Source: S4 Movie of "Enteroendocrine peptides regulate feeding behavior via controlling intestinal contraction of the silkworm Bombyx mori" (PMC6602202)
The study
The authors purify peptides from the midgut of Bombyx mori larvae, look for their receptors, and test what the peptides, including allatotropin (AT), do to feeding and to gut movements.

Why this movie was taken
It belongs to the observations of the esophagus in intact, undissected larvae. Fifth-instar larvae (about 2 days old) were fed a diet with 0.05% melamine, which makes the skin transparent. The larva is surrounded by soft sponge, held between two glass slides and filmed with a digital microscope in transmitted light. There is no fluorescent marker; according to the paper the dark shadow inside the thorax roughly matches the foregut and anterior midgut. The authors score two kinds of esophageal movement, called 'forward contraction wave' and 'peristaltic squeeze'. The movie covers periods before and after injection of AT solution (10^-5 M; 100 µL in the assay) into the hemolymph. Single view; no clock or scale bar is visible in the first and last frames, and the moment of the switch, playback speed and scale are not stated. The feeding state is not given for this movie; the matching dose experiment used larvae fed ad libitum.

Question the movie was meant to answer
Do the movements of the esophagus differ before and after AT injection, and if so, how?

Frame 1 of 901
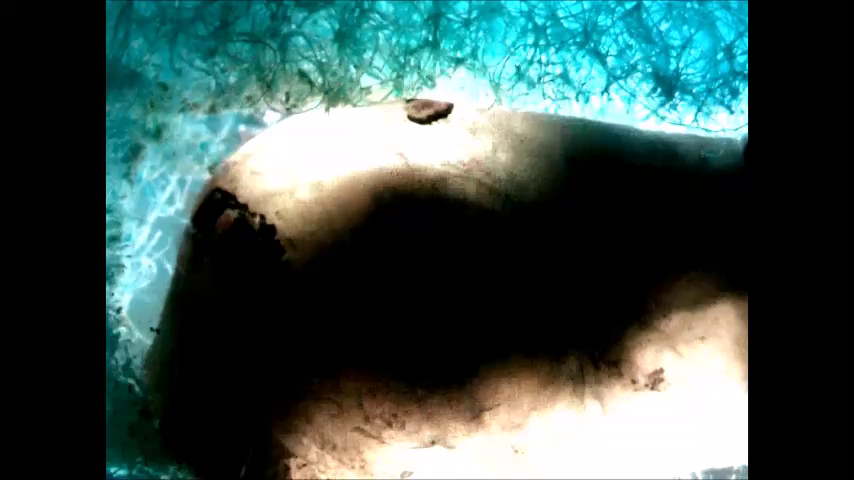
The larva's esophagus moves food from the mouth to the midgut, and this movie tests whether allatotropin changes how it does so. In insects, the foregut is a cuticle-lined tube wrapped in visceral muscle. In caterpillars, its rhythm comes largely from the frontal ganglion, whose motor neurons reach the muscle through the recurrent nerve, so waves of contraction can push contents along. Allatotropin, named for stimulating juvenile hormone synthesis in a moth, also stimulates visceral muscle, with the moth foregut among the tissues studied [PMC4357254], acting through a G protein-coupled receptor. Injected into the hemolymph, it bathes muscle, nerves and endocrine glands alike, so a change here would not by itself identify the target.

The gut now forms a broad, opaque shadow through the thorax, with bright, translucent body wall and hemolymph space on either side. Its density probably reflects ingested food plus tissue thickness, and it hides the inner wall, so movement must be read from the shadow's edge. Dorsally that edge carries a rounded shoulder beneath the dark skin patch, with a translucent dip behind it, and then slopes toward the head, probably where the wide anterior gut gives way to the narrower esophagus. The dip may be a constriction in progress, but one frame cannot show whether the muscle is contracting or resting. The sharp dark patches are probably pigmented larval skin markings; they follow the body wall and head, which helps separate body movement from gut movement. This is presumably the pre-injection baseline.

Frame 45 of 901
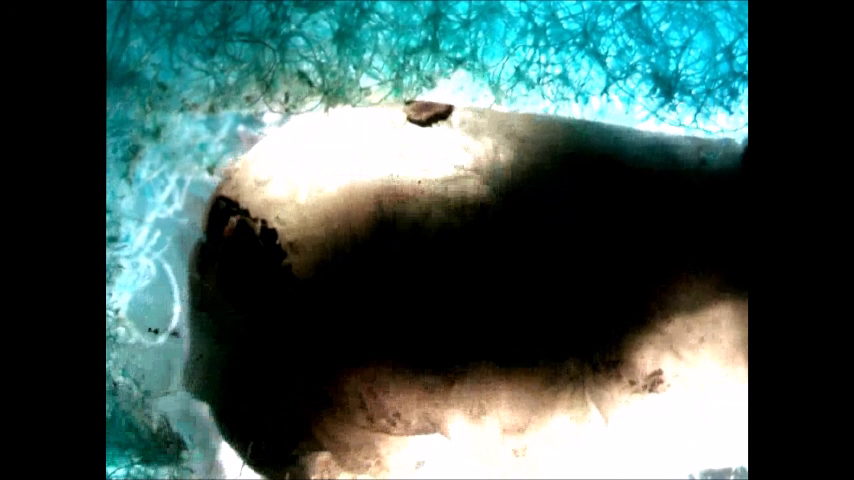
The gut is already moving rhythmically, so if this is the pre-injection baseline, it is an active one. The dorsal shoulder first sinks into a smooth slope by about frame 17. A new translucent cleft then opens behind the dorsal skin patch near frame 27 and shifts headward until, at frame 45, it lies just behind the patch with a rounded shoulder pushed ahead of it. The dorsal patch hardly moves and the first flattening precedes any clear head movement, so visceral muscle is probably squeezing the gut in sequence toward the head. This suits a forward contraction wave, but with the lumen hidden, it does not show food moving.

Separately, the larva pulls its head back and tucks it, slowly at first and most strongly toward the end. Body wall muscles probably do this, and the resulting hemolymph pressure could also deform the gut, so the last part of this wave is harder to interpret. The anterior skin marking is drawn back with the head, so it reports head posture and not the gut.

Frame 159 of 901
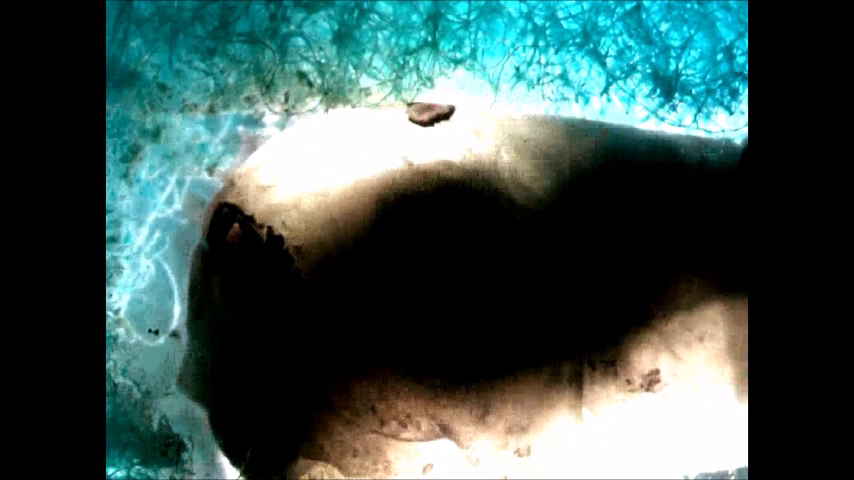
The foregut keeps sending the same wave toward the head, which looks like a rhythmic, sequential squeeze by its visceral muscle. Each time, a translucent cleft opens behind the dorsal skin patch with a rounded shoulder ahead of it, moves headward beneath the patch as the gut behind refills, and fades into a smooth slope. The cleft present at 45 runs out this way; others open near frames 71 and 119 and reach the front of the slope by about 100 and 143, and at 159 a further bulge and cleft have formed. A new wave therefore starts roughly every 40 frames. The cleft always opens in about the same region, but it does not stay there, as expected if a ring of contraction travels forward and the muscle behind it relaxes.

The head stays tucked through the first full wave, then briefly thrusts forward at about 127-139, after the next cleft has already opened, and withdraws by 151. Since the gut runs the same cycle with the head tucked or extended, head posture does not explain the rhythm, strengthening the visceral-muscle reading. Nothing marks the injection yet, so this still appears to be baseline activity.

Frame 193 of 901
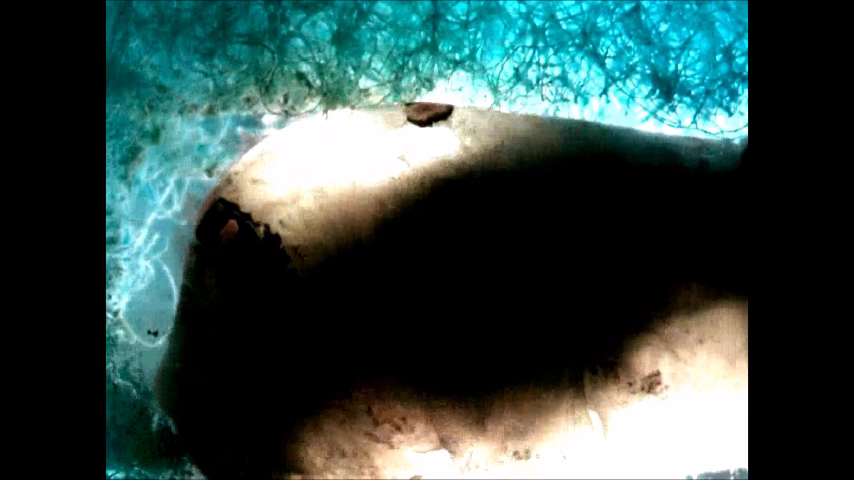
The foregut completes another cycle, and its constriction again runs headward, which fits a forward contraction wave. The cleft behind the bulge shifts toward the head as it becomes shallower. The stretch behind it darkens and fills, while the bulge ahead sinks, until by frame 187 one smooth slope runs toward the head. The ventral edge is drawn slightly inward too, first behind the patch near 169 and further forward by about 179, so the squeeze probably encircles the tube. Probably a band of circular visceral muscle contracts in sequence while the muscle behind it relaxes and refills. The hidden lumen leaves the direction of food movement unknown, and passive reopening of the cleft from behind could still contribute to what the dorsal edge shows.

The head stays nearly still while the cleft fades, then extends only after the slope is largely restored, so head movement did not start this flattening. Nothing here marks the injection, so this is presumably still baseline.

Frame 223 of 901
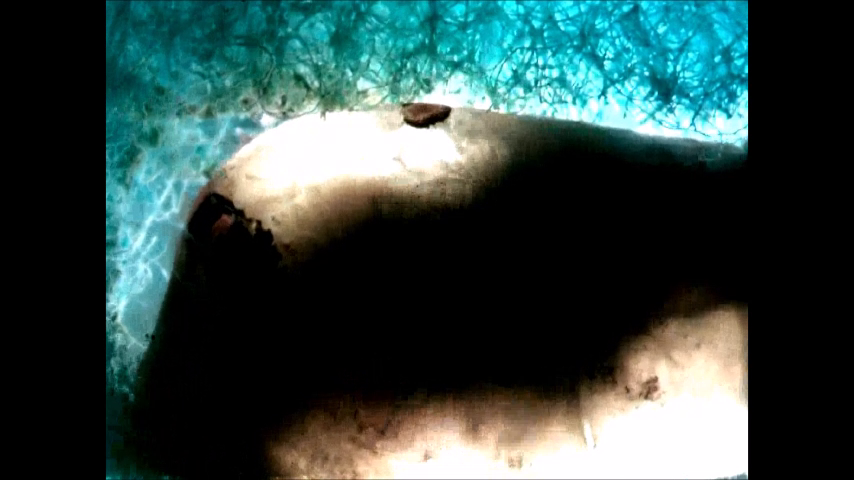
The foregut runs another contraction cycle, and both edges of the gut now support a narrowing that travels headward. The dorsal slope first swells into a shoulder nearer the head, a cleft then opens behind it, and the cleft broadens toward the head as the shoulder sinks. Ventrally, the shadow thins behind the sag, and this thinning also advances headward while the region ahead darkens. Opposite edges drawing inward suggest that circular visceral muscle is squeezing the tube in sequence, pushing some contents into the relaxed stretch ahead. This makes passive reopening of the cleft, my earlier alternative, less likely as the whole explanation.

A headward wave runs against the direction of swallowing, so it may mix or hold back food, but the lumen is still hidden. The head extends modestly during the cycle while the dorsal skin patch barely moves, so posture may add to the change without easily explaining the travelling narrowing. Nothing marks the injection, so I cannot attribute this wave to allatotropin.

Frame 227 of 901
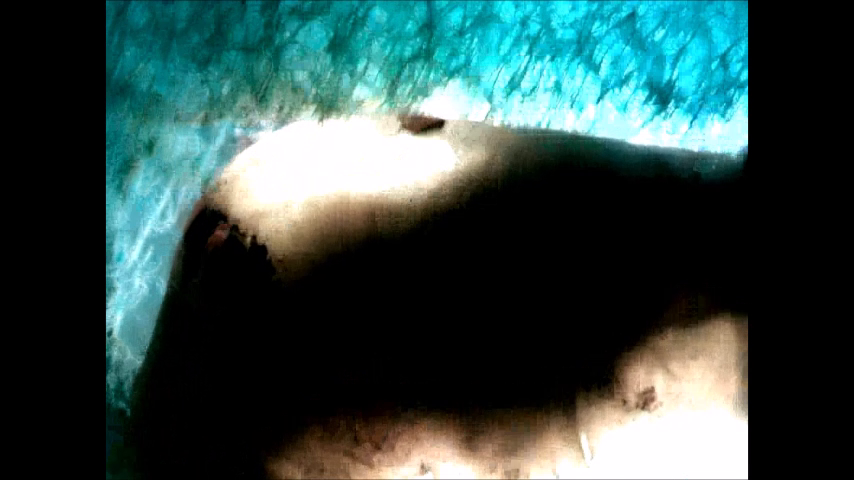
Most of the gut's displacement here is probably not a contraction: the whole preparation or the camera has been jolted. The dorsal skin patch, head marking and ventral skin mark all move ventrally by a similar amount, and the sponge strands smear even well away from the larva. A bout of wriggling would more likely bend the body and shift these landmarks unequally, although a larva heaving against the sponge could contribute. The movement may come from handling, possibly around the injection, but no needle or fluid entry is visible, so I would not set the treatment boundary here.

Once that shared shift is allowed for, the dorsal shoulder still looks slightly lower and its slope smoother. The visceral muscle may therefore be finishing the flattening phase of the earlier wave. The ventral edge does not draw inward to match, so this interval neither adds evidence for a circular squeeze nor shows an allatotropin response.

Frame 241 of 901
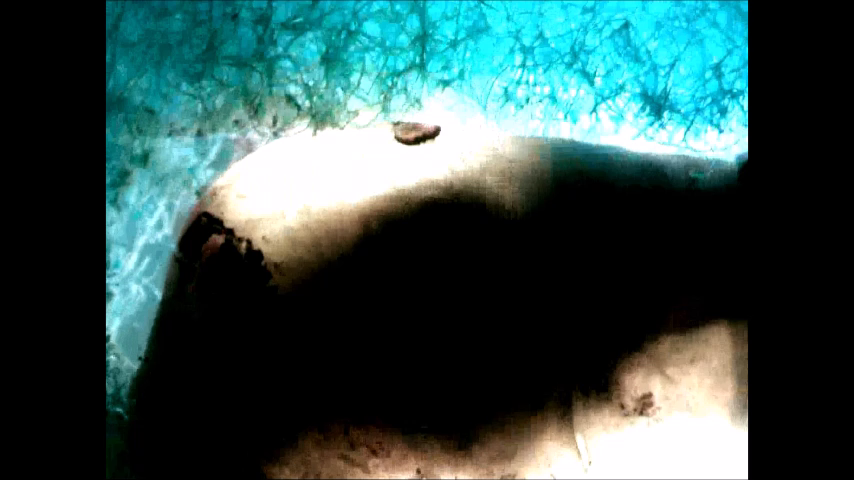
The foregut starts another squeeze, this time with the body almost still. Once the jolt settles, by about frame 232, the dorsal skin patch and head marking barely move. The smooth dorsal slope behind the patch then lightens by frame 236 and opens into a distinct cleft by frame 241. With no head thrust or body shift to account for it, visceral muscle is probably drawing the gut inward there.

The rounded shoulder ahead hardly rises, so it stands out mainly because the gut behind it narrows. The ventral sag deepens by more than the shared shift, mostly before the cleft opens. It could have received displaced contents, but the jolt makes that uncertain, and I see no matching ventral constriction.

The cleft forms in roughly its usual region but has not yet travelled, so this looks like the start of a cycle rather than a proven forward wave. The rhythm survives the disturbance, with nothing yet to mark allatotropin's arrival.

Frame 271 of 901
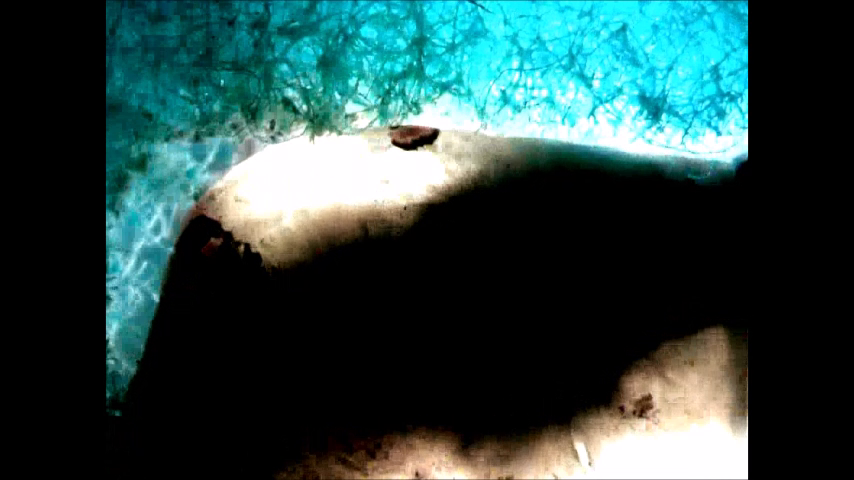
The squeeze that had just begun now completes a headward pass, so the foregut is again producing what looks like a forward contraction wave. The cleft deepens behind the dorsal skin patch through about frame 251. The gut behind it then thickens while the narrowing moves steadily forward, lying just behind the patch at 257-261 and beneath it at 265-271, when the old shoulder has sunk and a refilled shoulder stands behind it. Circular visceral muscle is probably contracting in sequence toward the head and relaxing behind.

The ventral edge draws inward at almost the same time, between about 265 and 271, and this indentation also shifts headward, which supports a squeeze that encircles the tube. Near the head the gut shadow looks thicker at 271, as it would if contents were pushed forward, but the illumination dims just then and enlarges every shadow, so I would not count that as filling. The dorsal patch and head marking hardly move during the pass. The pattern resembles earlier cycles, giving no sign yet of an allatotropin effect.

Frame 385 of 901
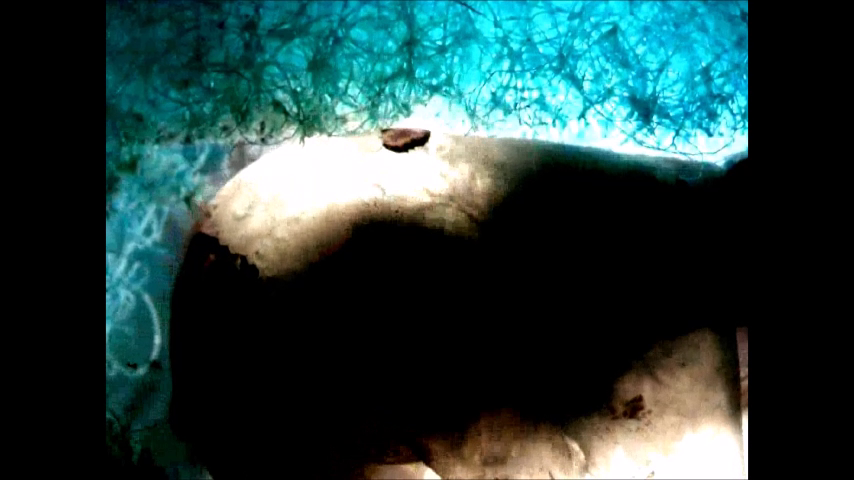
The foregut keeps its contraction rhythm going, with visceral muscle repeatedly narrowing and refilling the same stretch. After the previous wave runs out near frame 281, clefts are deepest behind the dorsal skin patch at about 293, 337 and 383, so the interval stays near 45 frames. Each of the first two moves headward and fades near the front of the slope, by about 319 and 363, with the gut behind it already refilled; the third is deep at 385. These are still forward contraction waves, at an unchanged pace. They are not identical: the cleft at 337 is deep dorsally, while those near 303 and 385 come with a clear inward pull of the ventral edge. Alternate waves may therefore recruit the muscle around the tube differently.

Meanwhile the larva slowly tucks its head, most clearly after about 345. The tuck could add to the ventral narrowing at 385, but not to the similar one near 303. The dorsal patch drifts forward only as much as the sponge beside it, so that drift is a shift of the preparation and not shortening of the thorax. The clefts come and go throughout, so posture does not set the rhythm. Nothing yet identifies an allatotropin effect.

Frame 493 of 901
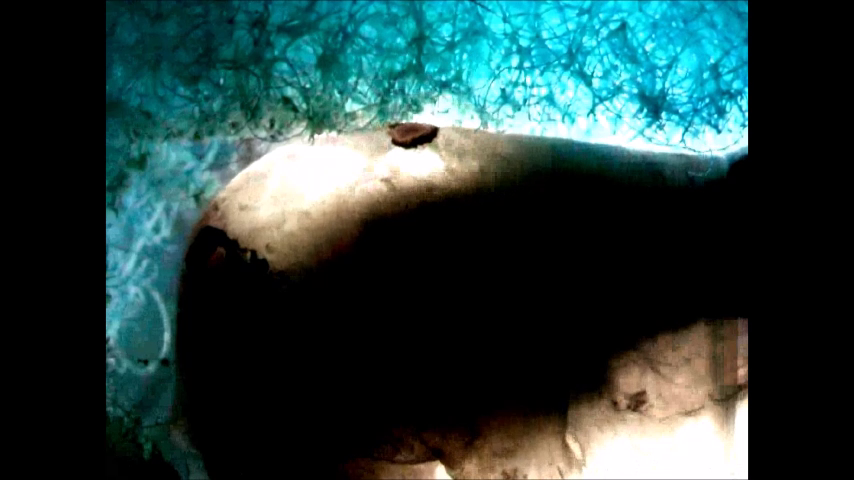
The foregut's visceral muscle keeps up its contraction rhythm, with every wave running toward the head. The deep cleft at frame 385 moves forward and gives way to one smooth slope by about 410. The next opens behind the dorsal skin patch, is deepest near 433, lies clearly nearer the head by 447 and fades by about 457. A third follows at about 479, so the interval is still 46-50 frames. This order fits forward contraction waves, with the muscle behind each squeeze relaxing and refilling.

The third wave is weaker. It is a clear cleft behind the patch at 473-479, but only a slight dip as it passes beneath the patch near 487, so at 493 the dorsal edge already looks like a continuous full rise, with the remnant still heading forward. The muscle may have contracted less strongly ahead, or the fuller anterior gut may have resisted it.

The head marking and dorsal patch drift slightly rearward with nearby sponge, probably a small shift of the preparation. It is too gradual to explain the repeated clefts, and it does not mark the injection or an allatotropin response.

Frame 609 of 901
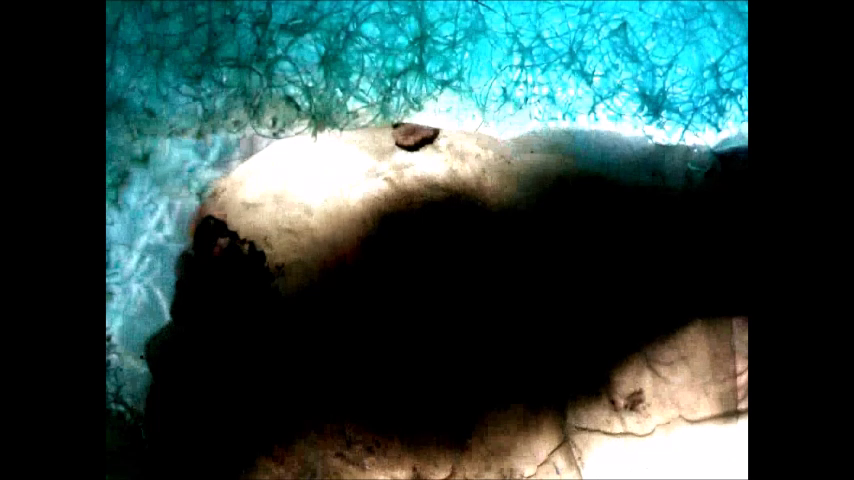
The foregut's contraction rhythm continues: new clefts are deepest behind the dorsal skin patch at about frames 523, 565 and 615 as this one builds, still 42-50 frames apart. The first two can be followed headward, reaching the front of the slope by about 545 and 599. The first is strong, with the ventral edge drawn in at the same time. The wave at 565 is clearly shallower than most earlier ones, about half as deep behind the patch, so visceral muscle may be squeezing less, or against a fuller tube. The cleft at 609 is again distinct.

The body wall changes more lastingly. A dark line, faint behind the ventral skin mark at 493, lengthens headward to the next segment boundary by about 531 and stays, probably as a skin crease or the edge of a fluid film between skin and glass. Then, between 545 and 551, the dorsal skin behind the patch bulges behind a new notch, and a translucent space opens over the gut and persists. Injected fluid could swell the hemolymph space like this, but so could a segmental fold formed as the larva extends its head, which happens over the same frames. With no injection visible, I would not assign this to allatotropin.

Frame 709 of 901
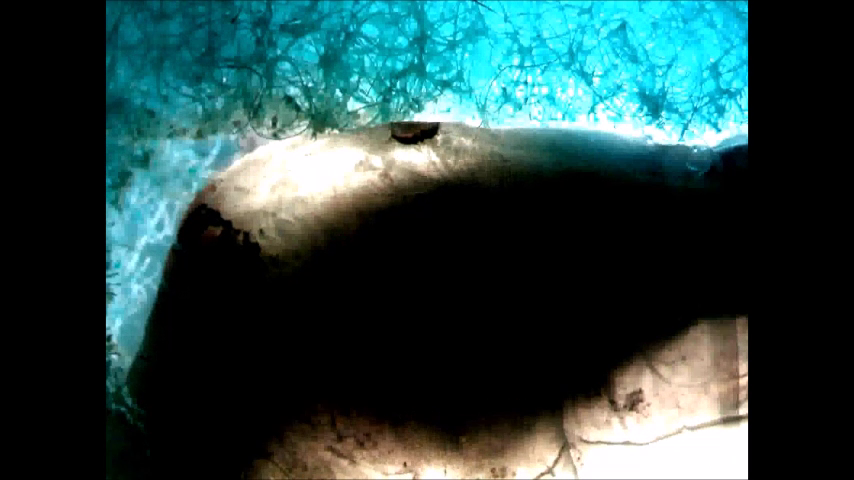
The foregut's contraction rhythm weakens and spaces out here, but does not stop. The wave at frame 609 runs headward on both edges and leaves a filled, domed gut by about 640. After the earlier spacing of roughly 45 frames, the next wave should fall near 660, yet there is only a faint dip, slight dorsally at about 651 and seen near the head on the ventral edge at 663-673. A clear wave returns at about 683-699: the ventral edge is cut inward behind, the indentation moves headward, and the dorsal edge behind the dorsal patch sinks with it, less deeply than in most earlier clefts. By 709 both edges have filled again. So full squeezes are now about 75 frames apart, with a weak one between. Visceral muscle may be skipping or underpowering every other wave, or a fuller gut may resist it.

The larva also reshapes itself: the head profile extends and smooths, the dorsal patch rolls toward the body's edge, and the notch behind it disappears. That favours a temporary skin fold over injected fluid as the notch's cause. An allatotropin response is possible, but posture could contribute and the injection remains unmarked.

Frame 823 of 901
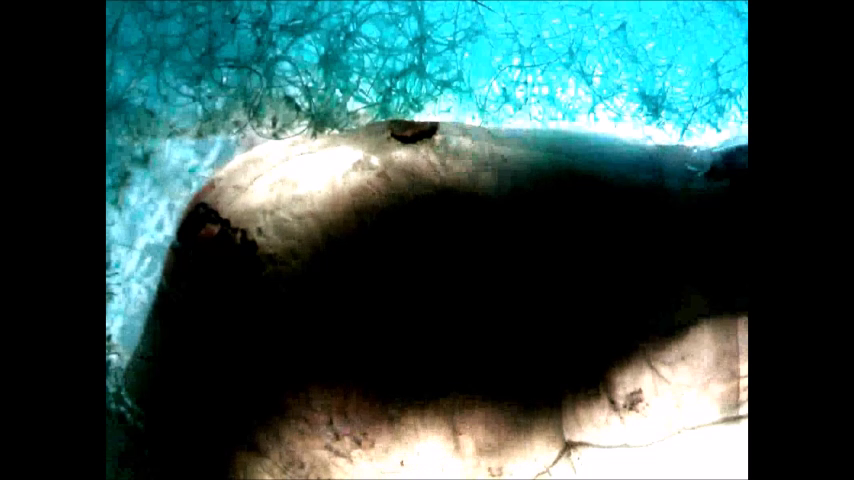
The foregut is still contracting, and its waves still run toward the head, but now they show best along the ventral edge. The gut is full until about frame 735. A squeeze then cuts into the ventral edge from behind at 743 and moves forward through about 760, with the dorsal edge behind the patch dipping as it passes. A second strong one runs the same way at 815-830, about 68 frames later. Between them only a weak narrowing appears, on the ventral edge near the head at about 789-807. Both edges close on the tube together, so circular visceral muscle is probably contracting all round it. The dorsal dips are shallower than the early clefts, yet with the deeper ventral indentation the gut narrows overall about as much as it did before.

The head marking and dorsal patch barely move, which makes posture an unlikely cause of these squeezes. The head-to-rear order of the wave is unchanged, so I would not call this a new "peristaltic squeeze" on shape alone. The wider spacing has now persisted with the larva nearly still, so a response to allatotropin is more plausible. With the injection unmarked, however, a lasting change in gut filling or in the larva's earlier repositioning remains possible.

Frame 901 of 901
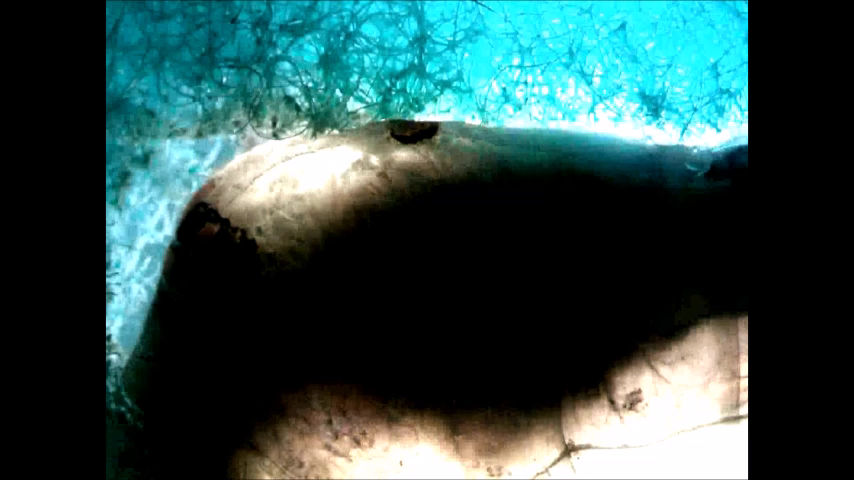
The foregut is still squeezing and refilling in its newer, more widely spaced way when the movie ends. As the strong wave at frame 823 passes toward the head, the ventral edge sags again behind it by 836-849. A weak narrowing then moves headward along that edge at about 853-870. The next full squeeze follows at 883-899: the ventral edge is cut in from behind, the indentation travels forward, and by 901 the rear has refilled. The dorsal edge behind the patch dips at 823, but barely at the last squeeze. With the skin landmarks nearly still, this is probably sequential contraction of circular visceral muscle. Full squeezes are again close to 68 frames apart, with one weak narrowing between.

Across the movie, the waves keep running headward, but regular dorsal clefts every 40-50 frames give way to stronger squeezes every 65-75 frames, separated by faint ones and clearest ventrally, around a gut that sits closer to the dorsal wall. That could be an effect of allatotropin on the pacing or strength of foregut contraction. But no injection is visible and this is one larva, so posture, gut filling or the injected volume could contribute. The movie also cannot show whether allatotropin would act on muscle or on its nerves.

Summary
The silkworm's foregut is a muscle-wrapped tube; in other caterpillars, the frontal ganglion largely drives its rhythm. Here, opaque contents probably make the gut stand out, so visceral muscle activity shows only at its edges.

From frame 1 to about 615, a dorsal cleft opened behind a rounded shoulder every 38-50 frames (mean about 44) and ran toward the head while the gut behind refilled. The ventral edge often drew in with it, most clearly on alternate waves (for example near 217, 303 and 387), as expected if circular muscle contracts in sequence and relaxes behind. Head movements sometimes overlapped these waves but did not set their rhythm. A jolt of the whole preparation at 225-233 did not interrupt the wave in progress.

A dark line lengthened along the ventral skin at 489-531, and at 545-551 the dorsal skin folded and a clear space opened over the gut. The fold was gone by 709. After about 615 the rhythm changed: the wave expected near 655 was faint, and full squeezes came near 687, 751, 819 and 887, about 64-76 frames apart, with faint narrowings near 665, 799 and 860. They still ran headward. The dorsal dips were shallower, the ventral indentation was prominent, and the overall narrowing of the first three was comparable to before; the last was weaker.

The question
The movements do change, in spacing and form but not in direction. Early waves follow one another about every 44 frames with deep dorsal clefts; late full squeezes are about 68 frames apart, with a weak one usually visible between them. If the weak ones are counted, the underlying rhythm has not slowed; alternate waves have faded. Playback speed is not stated, so these cannot be given as rates per minute.

Whether this matches the authors' two categories is uncertain. In their example movie, a notch running headward along the dorsal gut edge probably is the "forward contraction wave", and a deep constriction from both sides, which also dents the body outline, probably is the "peristaltic squeeze". The late squeezes here narrow both sides but do not visibly dent the body wall, so a switch from one category to the other is not shown.

The switch to the treated period is not visible, and the waves run on without a break at the jolt. If injection came at the jolt, some nine early-type waves followed before the change, so any effect was delayed. If it came near 545-615, the change could be an allatotropin response. One larva without a saline control cannot separate peptide from injected volume, posture or gut filling.

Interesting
1. The waves travel toward the head, against swallowing, from start to finish. They may mix food or hold it back from the midgut. I am sure of the travel, unsure of its function. Radio-opaque food under X-ray imaging would show where contents move.

2. Alternate waves already differed early, and later every other wave nearly disappears. The foregut pattern generator may alternate between two muscle groups and lose one of them, or a fuller gut may resist one kind of squeeze. I am fairly sure of the change, unsure of the cause. Saline injections, controlled gut filling and frontal-ganglion recordings, followed by allatotropin on isolated foregut with and without its nerves, would separate these. The authors' dissected ileum was inhibited by allatotropin, so the peptide need not act alike along the gut.

3. The ventral line and dorsal fold appear before the rhythm changes. Body-wall tension or hemolymph volume may have changed; the line could be a crease or the edge of leaked fluid against the glass. My confidence is low. Hemolymph pressure recording and higher-resolution imaging during saline injection could test this.

